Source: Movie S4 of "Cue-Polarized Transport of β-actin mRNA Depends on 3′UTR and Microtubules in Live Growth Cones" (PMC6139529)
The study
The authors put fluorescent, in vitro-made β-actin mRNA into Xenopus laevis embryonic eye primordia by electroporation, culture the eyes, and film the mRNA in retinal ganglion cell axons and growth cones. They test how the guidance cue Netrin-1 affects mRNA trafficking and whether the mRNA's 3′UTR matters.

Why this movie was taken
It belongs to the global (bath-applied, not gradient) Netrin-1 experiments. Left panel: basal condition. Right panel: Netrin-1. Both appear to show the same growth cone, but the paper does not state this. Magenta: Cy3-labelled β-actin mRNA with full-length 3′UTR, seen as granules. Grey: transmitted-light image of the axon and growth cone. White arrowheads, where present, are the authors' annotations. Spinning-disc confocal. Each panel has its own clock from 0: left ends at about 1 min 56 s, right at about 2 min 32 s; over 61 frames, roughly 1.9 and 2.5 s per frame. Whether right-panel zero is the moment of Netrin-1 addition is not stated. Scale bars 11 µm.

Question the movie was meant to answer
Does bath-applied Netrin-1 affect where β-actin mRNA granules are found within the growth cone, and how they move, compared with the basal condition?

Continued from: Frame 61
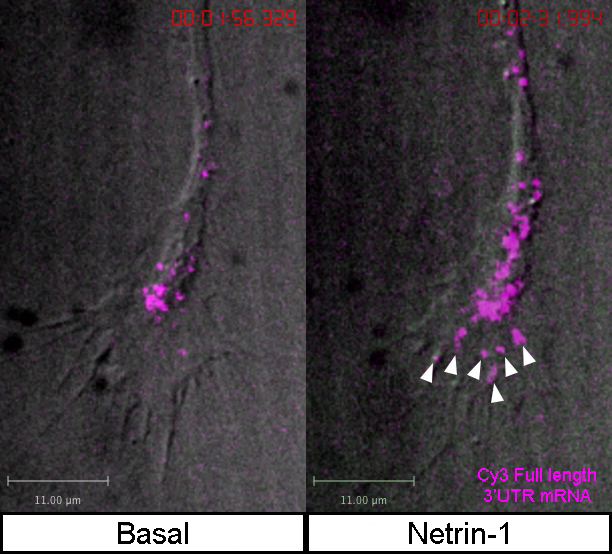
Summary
This retinal ganglion cell growth cone keeps most labelled β-actin mRNA in its central domain, while the axon shaft moves individual granules both ways, probably with kinesin and dynein on microtubules. In the basal state, the central cluster stays anchored throughout. Single granules still visit the periphery: one moves 3.3 µm outward beside the cluster at 0:02–0:12 (0.3 µm/s), probably reaches farther out by 0:38, and drifts back by 1:08. Another steps outward at 1:51–1:53.

In Netrin-1, mRNA already fills a longer central column at 0:00. One shaft clump runs rearward at about 1.1–1.2 µm/s by 0:10. Three peripheral granules drift back toward the column at 5–9 µm/min from 0:30 to 0:50, while the column loosens. A clump forms at its leading edge at 1:28, runs 2.7 µm outward by 1:31 (about 1.1 µm/s) and then creeps back. A second, fainter granule probably runs about 5 µm outward at 2:04–2:14. From 1:56 to 2:31, shaft and neck cargoes advance at 0.2–0.3 µm/s, and several peripheral granules are present by 2:24. Brief dimming at 1:20 and 2:16 probably reflects illumination. No protein synthesis or turning was measured.

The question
The movie answers partly. For location, both conditions usually show only zero to three lasting granules clear of the central mass until 1:56, although the Netrin-1 clump is larger. The peripheral rise comes later: two to four lasting granules up to 2:24 under constant display, then more, with six arrowheads, after the display changes at 2:27. No basal frames exist for that period. For movement, both conditions show pauses, runs in both directions, outward excursions and slow inward drift. The fastest outward runs (about 1 µm/s at 1:28–1:31 and 2:09–2:11) occur only with Netrin-1; basal ones reach 0.3–0.4 µm/s. Granule excursions into the periphery without added cue, reduced by colchicine, are known in these neurons (PMC4350973), and Netrin-1 shifts β-actin synthesis toward the periphery (PMC5428787). One growth cone and an unstated addition time prevent a causal conclusion.

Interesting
1. Peripheral mRNA may switch carriers. Granules move outward at up to motor speed, then creep back at 4–9 µm/min in both conditions. This could be microtubule entry followed by actin coupling; I am moderately confident in the motion, less in the mechanism, because one granule barely followed its neighbour. Imaging mRNA with EB3 and an actin-flow marker, then slowing flow with blebbistatin, would test it.

2. The neck may act as a pausing and sorting site. Netrin-1 cargoes park, meet and part there (1:03–1:49), one granule staying parked while others pass it, and basal granules also park. Confidence is moderate, since the sample is small. Kymographs with microtubule and mitochondrial markers would show whether pauses cluster at particular structures.

3. Clumps may be several granules sharing a carrier. They split and regroup, and mRNA outlines a lasting granule-free gap from 0:00 to 0:22, possibly an organelle; other work links RNA granules to Rab7a late endosomes in these axons (PMC6333918). Confidence is low, because overlap could mimic this. Two-colour mRNA with a Rab7 label would test it.

